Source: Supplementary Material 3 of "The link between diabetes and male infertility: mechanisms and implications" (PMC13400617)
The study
The authors compare men with and without diabetes, and with normal or abnormal semen, by blood hormones, routine semen analysis (count, motility, head and tail shape) and markers of cell death in sperm.

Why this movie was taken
It is one of a set of example recordings of human semen samples, used to document sperm number, shape and movement and to support the sorting of men into fertile and infertile groups. Which group this donor belonged to, and whether he was diabetic, is not stated for this file. The image is a single panel of unlabelled spermatozoa; there is no fluorescent marker, and grey tones are optical contrast only. The paper calls it phase-contrast microscopy, recorded with OCTAX EyeWare software. There are 321 frames; the frame interval is not given, and no clock or scale bar is visible in the frames supplied.

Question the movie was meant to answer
How many spermatozoa are in the field, what do their heads and tails look like, and how, if at all, do they move?

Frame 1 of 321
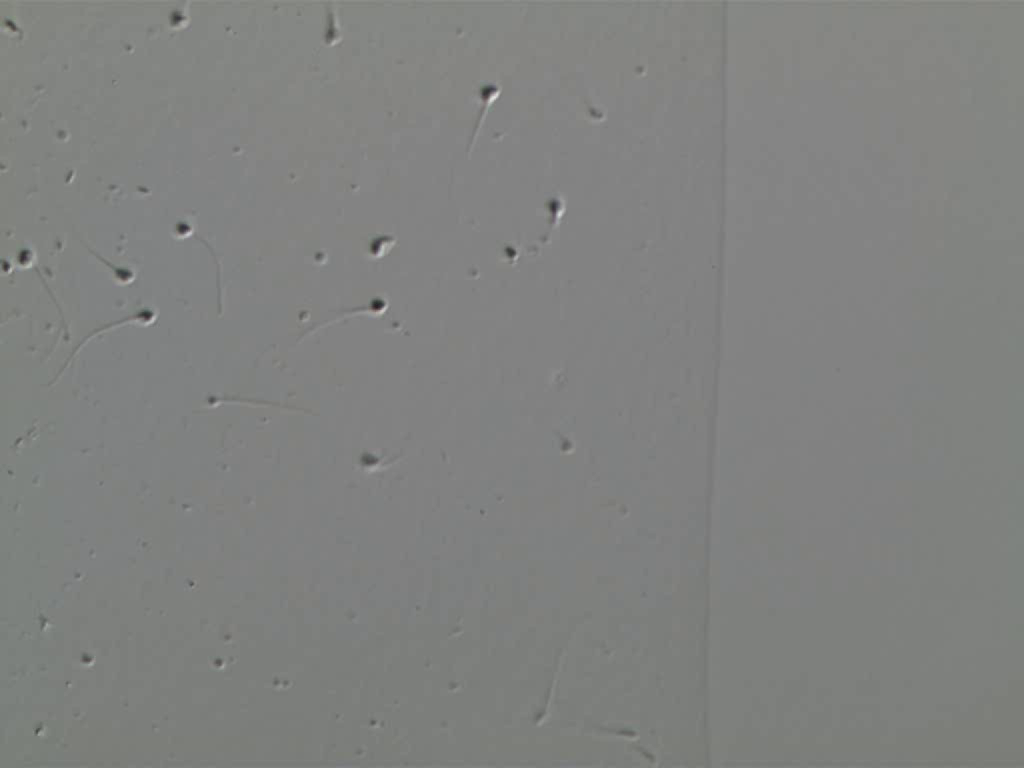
These are human spermatozoa, each built to carry a haploid nucleus to an egg. The head holds tightly packed DNA under an acrosome, and the midpiece holds mitochondria. The flagellum is a 9+2 microtubule axoneme whose dynein motors, fuelled by ATP from glycolysis and mitochondrial respiration, slide the doublets to make bending waves. Diabetes could probably weaken this system through oxidative damage to membranes, mitochondria and DNA, but this donor's status is not stated. The recording tests how many sperm are present, how they are shaped and whether their tails beat.

Roughly a dozen to fifteen recognisable sperm lie sparsely in the fluid, none beyond the boundary line, which is probably the edge of the drop. Several have a compact head and one long, straight or gently curved flagellum. Others look abnormal or incomplete: one head-sized body is bent and shows no tail, and another cell has a short stalk followed by a row of small beads, perhaps a fragmenting tail or adhering debris. Tails out of focus could also seem short or missing. The many smaller round bodies may be cell fragments, shed cytoplasm or detached heads. The relief-like shading prevents a reliable reading of acrosomes or vacuoles. A gently curved tail fits either a paused beat or an immotile cell, so motility cannot yet be judged.

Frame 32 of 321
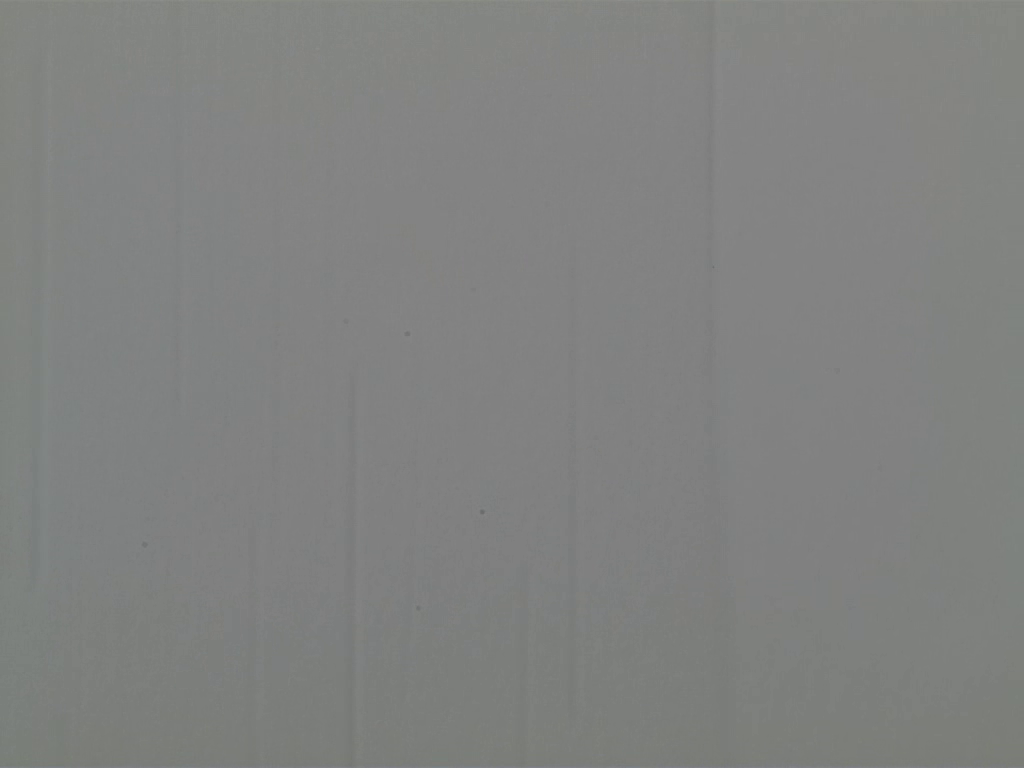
At least six sperm prove to be progressively motile, swimming head first with the flagellum trailing, so their axonemal dyneins have ATP and are producing propulsive bends. Two descend from the upper edge, one swims obliquely across the lower field, two head upward and another leaves through the lower edge. A further motile cell meets the bent, tailless body, turns aside, comes back against it, and then meets one of the descending sperm. The two heads then overlap as one dark spot with two tails and move on together away from the bent body, either stuck or merely stacked.

Motility varies between cells: one near the left side creeps forward, while a cell near the top swings its tail with almost no advance, perhaps because its head is stuck. The curved-tail cell and the straight-tail cell stay put with unchanged tails, so they are probably immotile, and the bent body is passive.

The earlier beaded "tail" was separate debris, because that sperm swims away and leaves the beads behind. The cells' final disappearance at once is neither departure nor death: the stage starts to travel along the drop edge, and they smear into parallel streaks while the edge stays sharp.

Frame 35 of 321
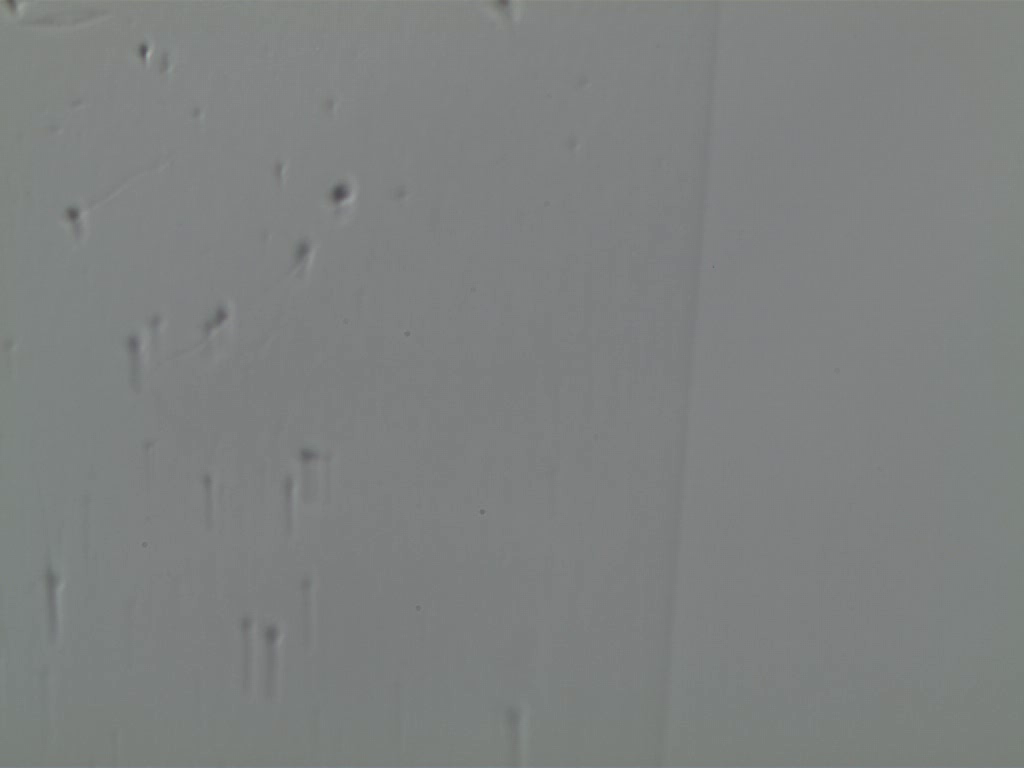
The sperm now in view are probably a different group further along the drop edge, so the earlier swimmers cannot be followed into this frame. The stage is still slowing: cells are drawn into streaks parallel to the edge, while the edge itself stays visible.

This part of the drop is also sparsely populated, with roughly twenty bodies, from sperm heads to small fragments, and again none beyond the edge. That supports the edge as a fluid boundary the cells do not cross. Three sperm carry a readable flagellum, each long and thin. A faint spindle-shaped outline near the upper corner has no head and is probably debris. One darker, rounder body with no clear tail could be an abnormal head, a detached head or a round cell.

The parallel "tails" on lower cells are motion smear, not flagella. Motility here cannot yet be judged, because stage motion masks any swimming.

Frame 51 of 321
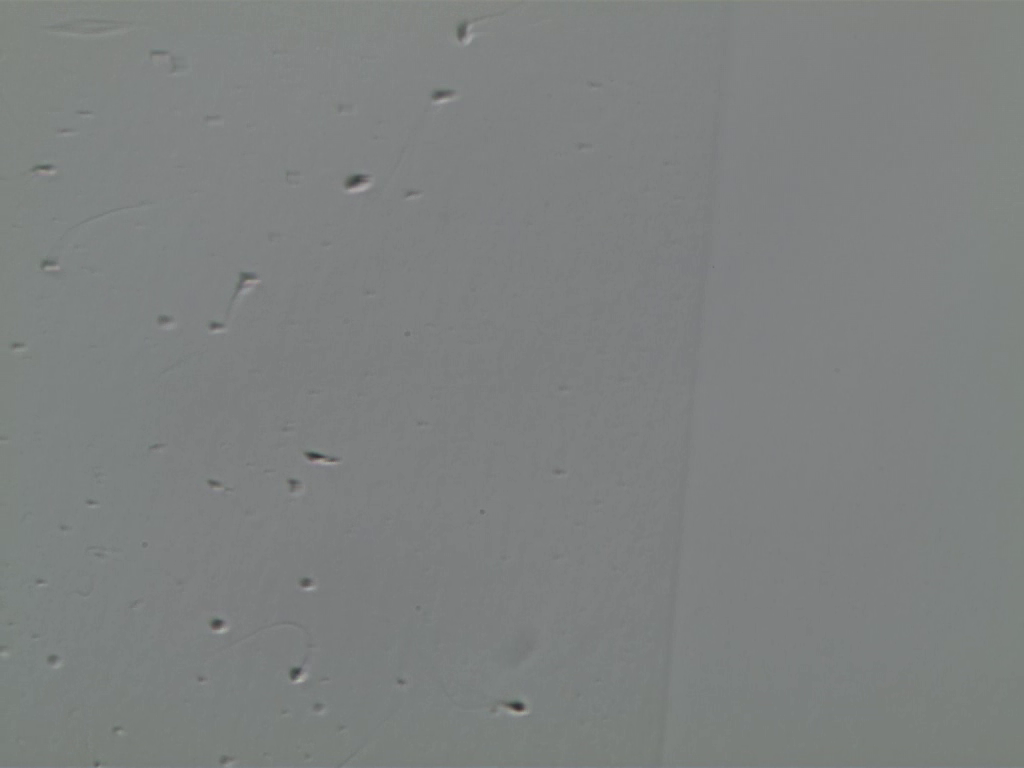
With the stage still, this group of sperm shows a range of motility. One swimmer with a straight, trailing flagellum runs up to the large round body, passes over or beside it and keeps its course, so its dyneins are driving a strong beat. A straight course need not mean a symmetrical beat, because rolling can average out an asymmetrical one, as shown in mouse sperm (PMC4354980). The round body stays put and shows no tail. It could be a round cell or an abnormal or detached head.

A second sperm swims out at the left, another leaves below, and one enters from above. The long-tailed sperm reshapes its flagellum repeatedly but advances only about a quarter as far as the fast swimmer. Near it, another swings its tail widely past a small round body while its head turns and creeps: plenty of bending, little thrust. A lower cell moves briefly, then stops with its tail hooked, perhaps stuck to the glass.

Many tailless bodies remain passive.

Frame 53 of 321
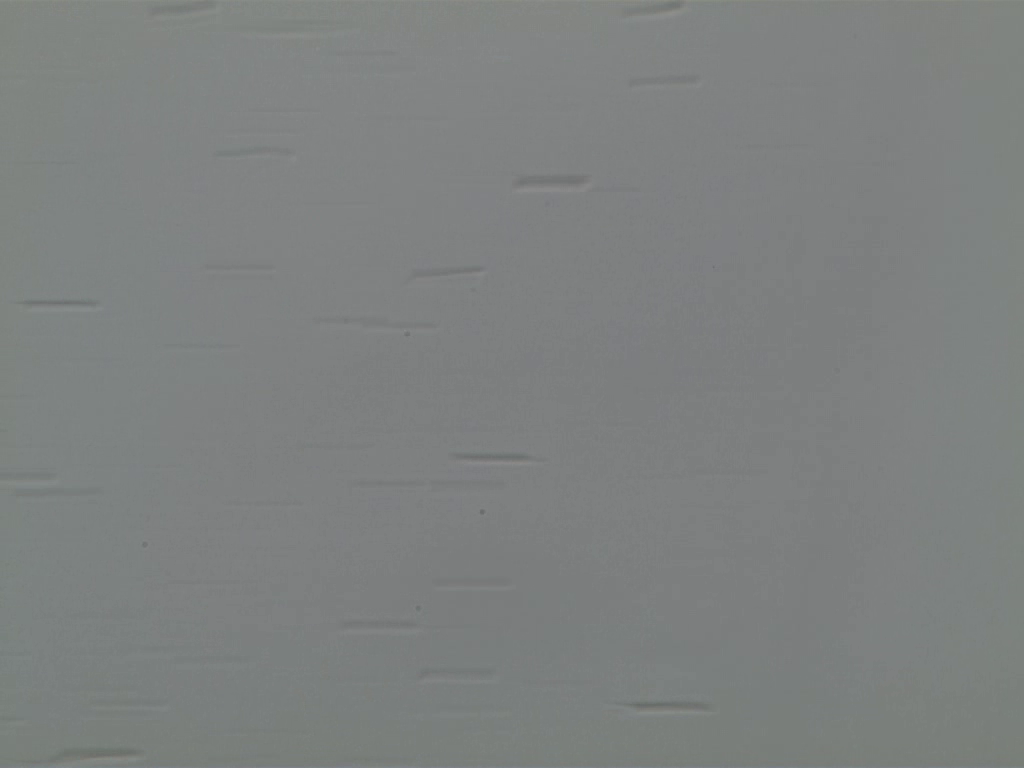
The sperm are being carried passively here: the stage is moving, so these two frames say nothing new about flagellar beating. Swimmers, immotile cells and the large tailless round body all shift together, away from where they lay and toward the drop edge's former position, while the edge itself moves the same way and blurs. A real fluid current would probably carry the cells past a fixed edge, so stage travel fits better. The bars now drawn out from each head are motion smear, not tails, and flagellar shape cannot be read.

The travel is across the edge this time, bringing the interior of the drop into view. At least four further cells or cell-sized bodies have entered from that side, so the sperm population continues inward, though its density cannot yet be counted. A few tiny dots stay fixed while everything else moves; they are dirt in the optics and should not be counted as cell fragments.

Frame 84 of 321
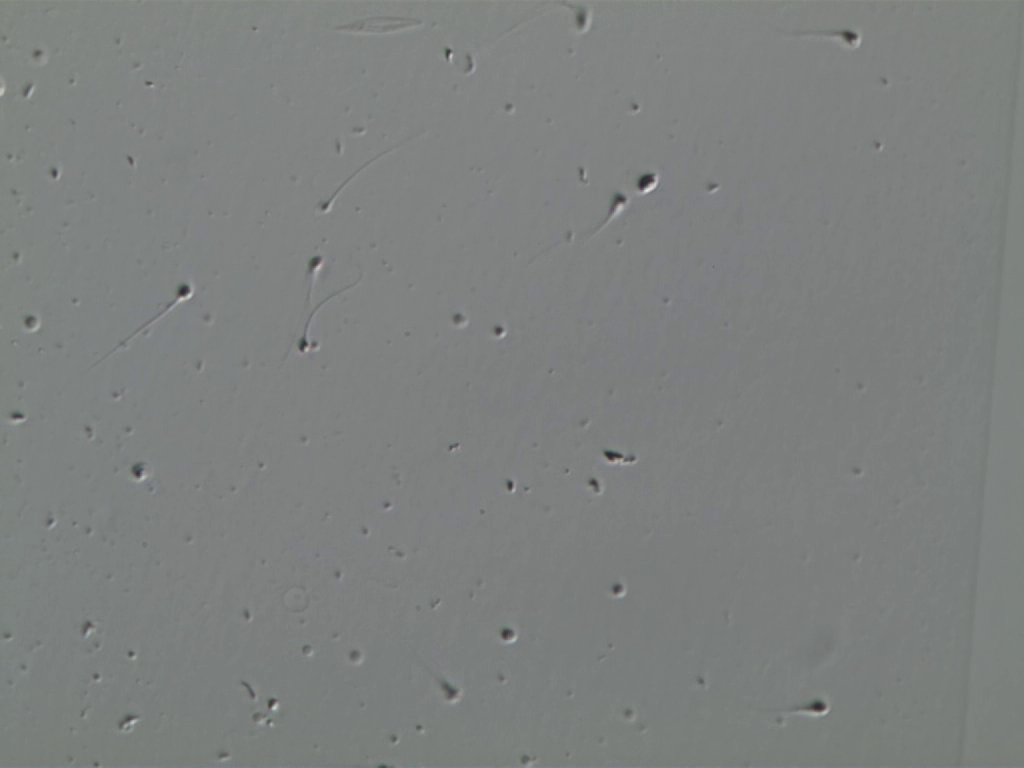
The sperm again propel themselves, now that the stage has settled, and their speeds differ widely at one site. The fastest enters from the left and crosses the lower field on a nearly straight path, so its dyneins sustain a strong beat whose sideways forces cancel out over time. Two others pass in opposite directions near the top without obvious deflection; the descending one then almost stops. Another swims upward past a slower, curved-tailed cell going down, whose head ends against a small particle. One leaves below.

The cell heading for the large round body covers roughly a sixth of the fastest cell's distance, bending its tail while its head swings. It is probably the earlier creeping sperm, and its steady advance argues against a fixed head. The round body remains passive.

One sperm on the left straightens its tail and then stays put, either paused or stuck. Another, at lower right, never shifts and is probably immotile. About nine tailed sperm are in view, so most of the scattered small bodies are not swimming sperm.

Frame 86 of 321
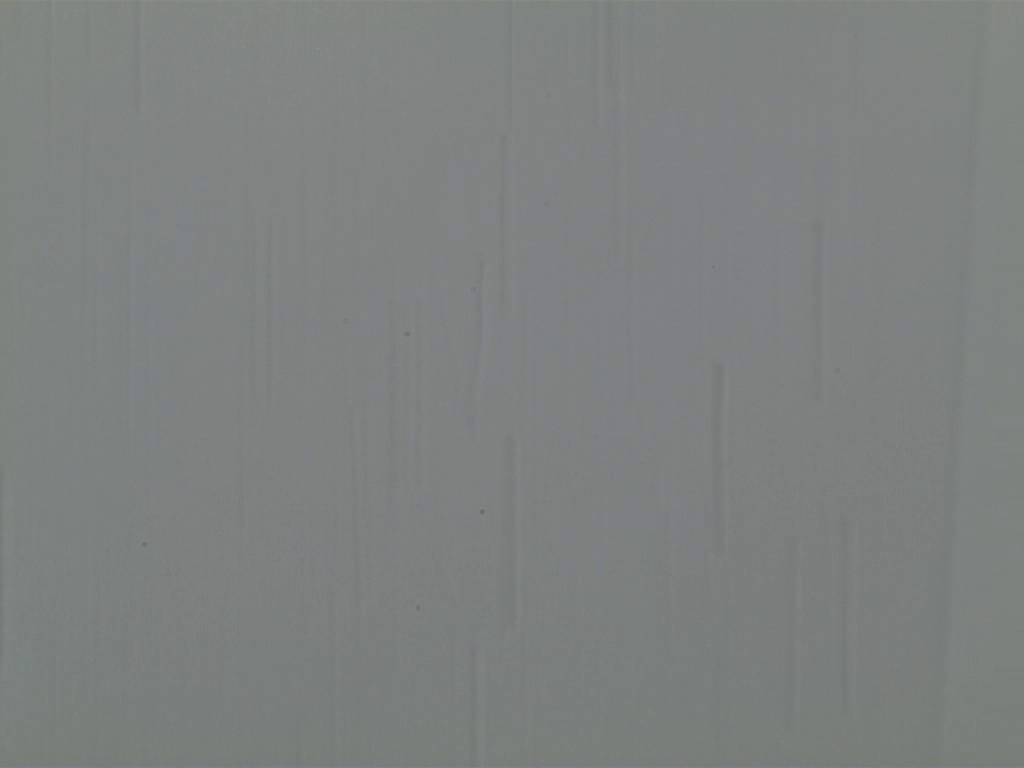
The sperm and debris are being carried passively again, so this interval reveals nothing reliable about their swimming. Cells near the drop's edge smear into parallel streaks of similar length and shift together by far more than the fastest swimmer could cover between neighbouring frames, which fits stage travel better than a change in flagellar beating. The travel now runs along the edge, and the group just scored is carried out of view.

One streak is wavy while its neighbours are straight. It may come from a sperm with a curved or beating tail, but smear makes that a guess. No streaks lie beyond the edge at this new stretch, which again supports a fluid boundary that confines the cells. The tiny dots that stay fixed while everything else moves strengthen the reading that they are dirt in the optics. The incoming sperm cannot yet be counted or judged for shape.

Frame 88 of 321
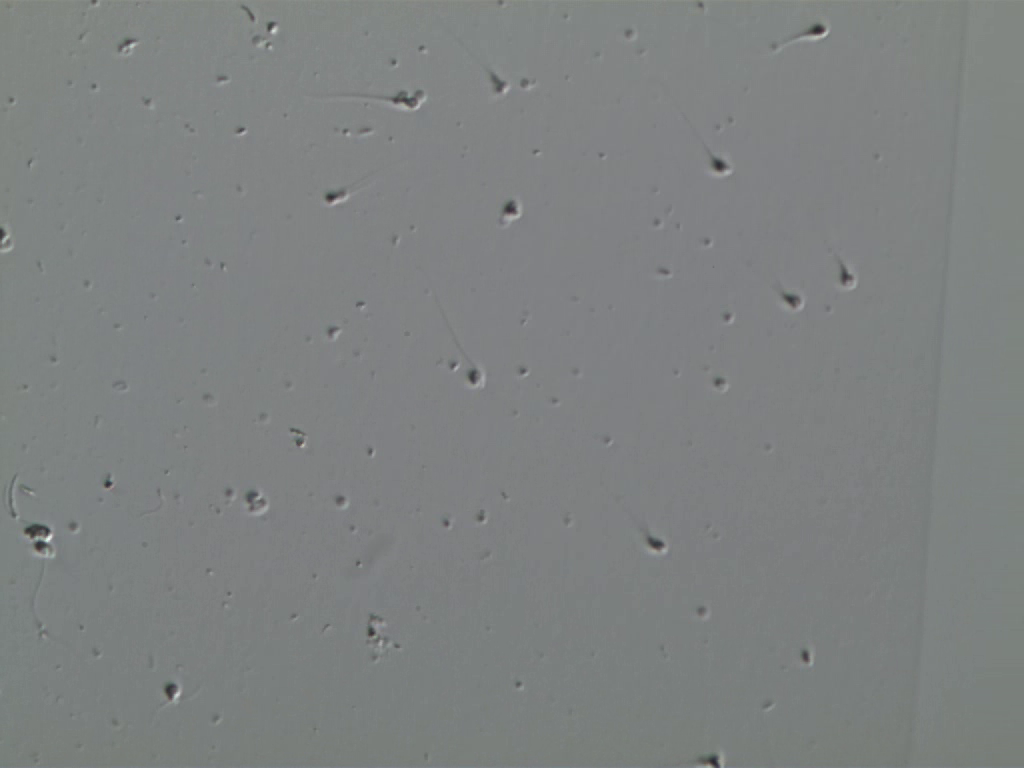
Another stretch of the drop edge has come to rest, so the sperm can be counted and their shape judged again, though one sharp frame cannot show whether their axonemes are beating. The streaks shorten steadily and resolve into cells, as expected from a stage slowing down.

About ten or eleven sperm have a visible flagellum, and a few sperm-sized bodies show none. Most tails are thin and nearly straight. One near the top looks short and thick, perhaps an abnormal tail or one partly out of focus. About six cells point their heads the same way, toward the edge and downward. Residual flow, attached heads or chance could align them; a shared swimming direction is only a guess.

One head lies against several small round bodies, and at the far left a large dark clump carries a long tail, probably a sperm stuck to debris or to another cell. Such attachment could hinder swimming. No cells lie beyond the edge.

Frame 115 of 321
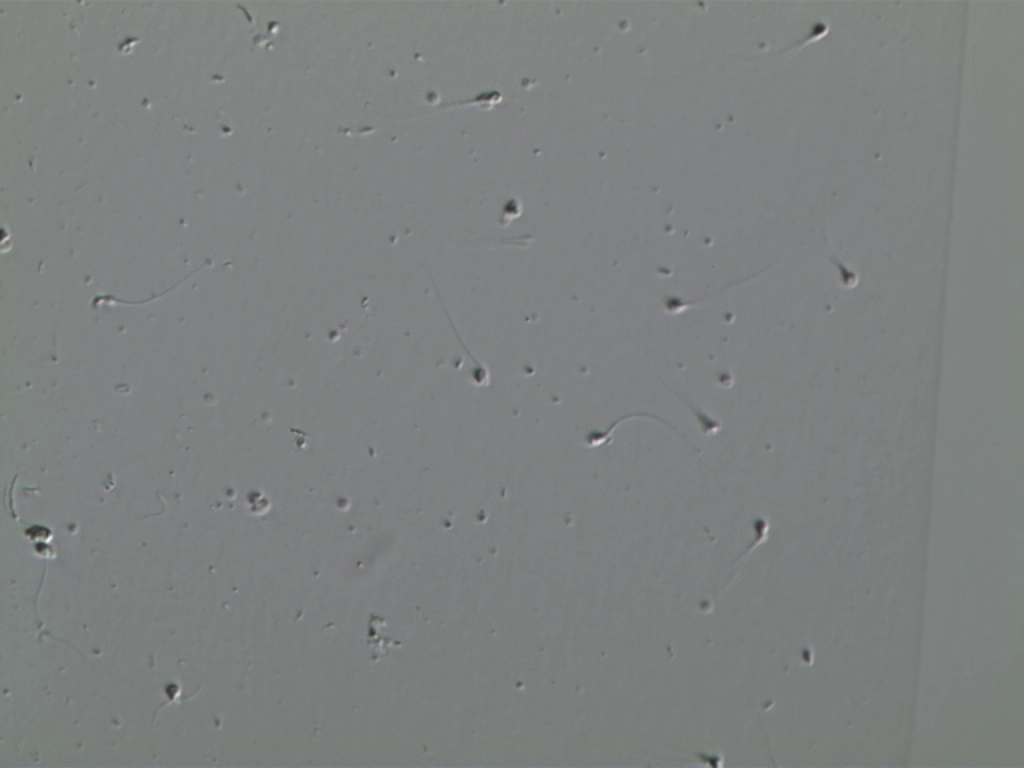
At least six sperm here are propelling themselves, so the shared orientation in the last note was not residual flow: the debris stays put while the cells part ways. One sperm swims a nearly straight diagonal toward the drop edge, which fits a balanced flagellar beat. Two others that faced the edge curve back into the drop without touching it. One of them shows a deeply arched tail, so unequal bending to its two sides probably steers it; calcium regulates such asymmetry in sperm generally. Another swims inward at the left, and a slower one low in the field turns from downward to upward while covering about a quarter of the straight swimmer's distance.

The sperm among small round bodies creeps forward about a fifth as far, passing one body that stays behind its head, so these bodies hinder it at most partly. Several tailed sperm, including the one in the dark clump, do not advance and are probably immotile or stuck. A bent, tailless body at this site, resembling the one at the first stop, also remains passive.

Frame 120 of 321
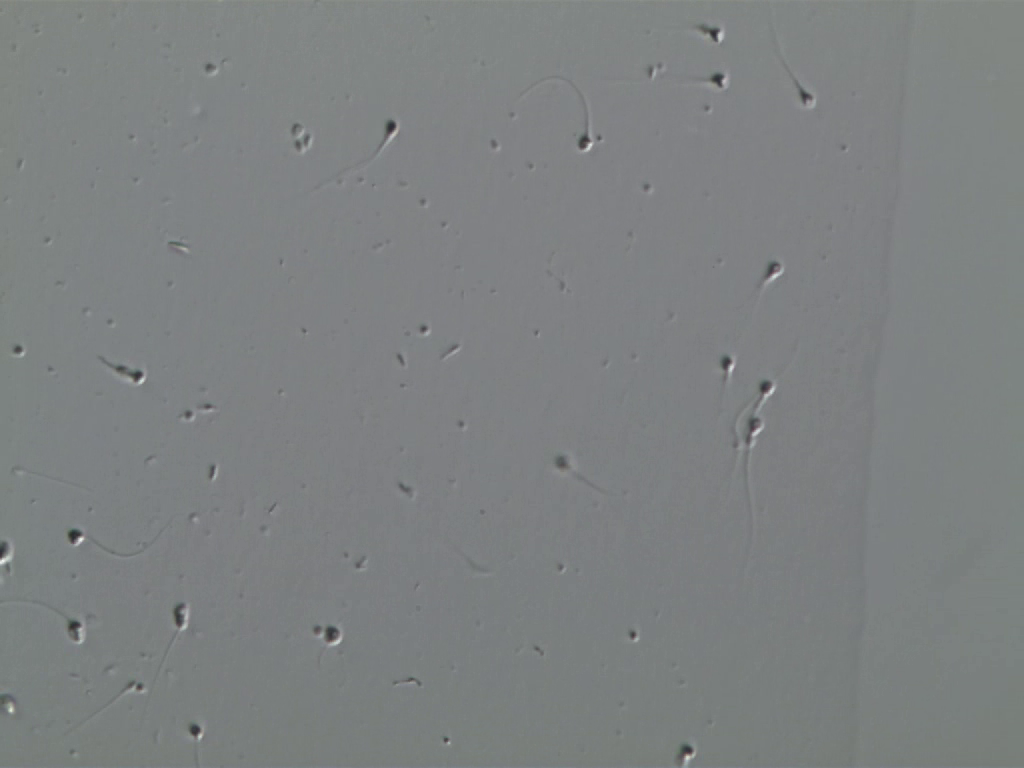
The sperm are first carried passively along the drop edge by another stage move, then a new and more crowded stretch comes to rest. About sixteen cells have a visible flagellum, against ten or eleven at the last stop, so counts vary between sites in the same drop.

One sperm is probably swimming already: as the stage settles, its head shifts relative to nearby debris with its tail trailing, and it blurs, perhaps because it swims out of the focal plane. Most others still move with the debris, so motility cannot yet be judged.

One tail is bent into a deep arch, either a strongly asymmetric beat or a fixed bend. Another cell, away from the edge, is short and thick behind the head, possibly from retained cytoplasm or a folded tail. Near the edge, three sperm lie close together, two with overlapping tails, which could be chance crossing or sticking. A headless thread at the left might be a detached tail.

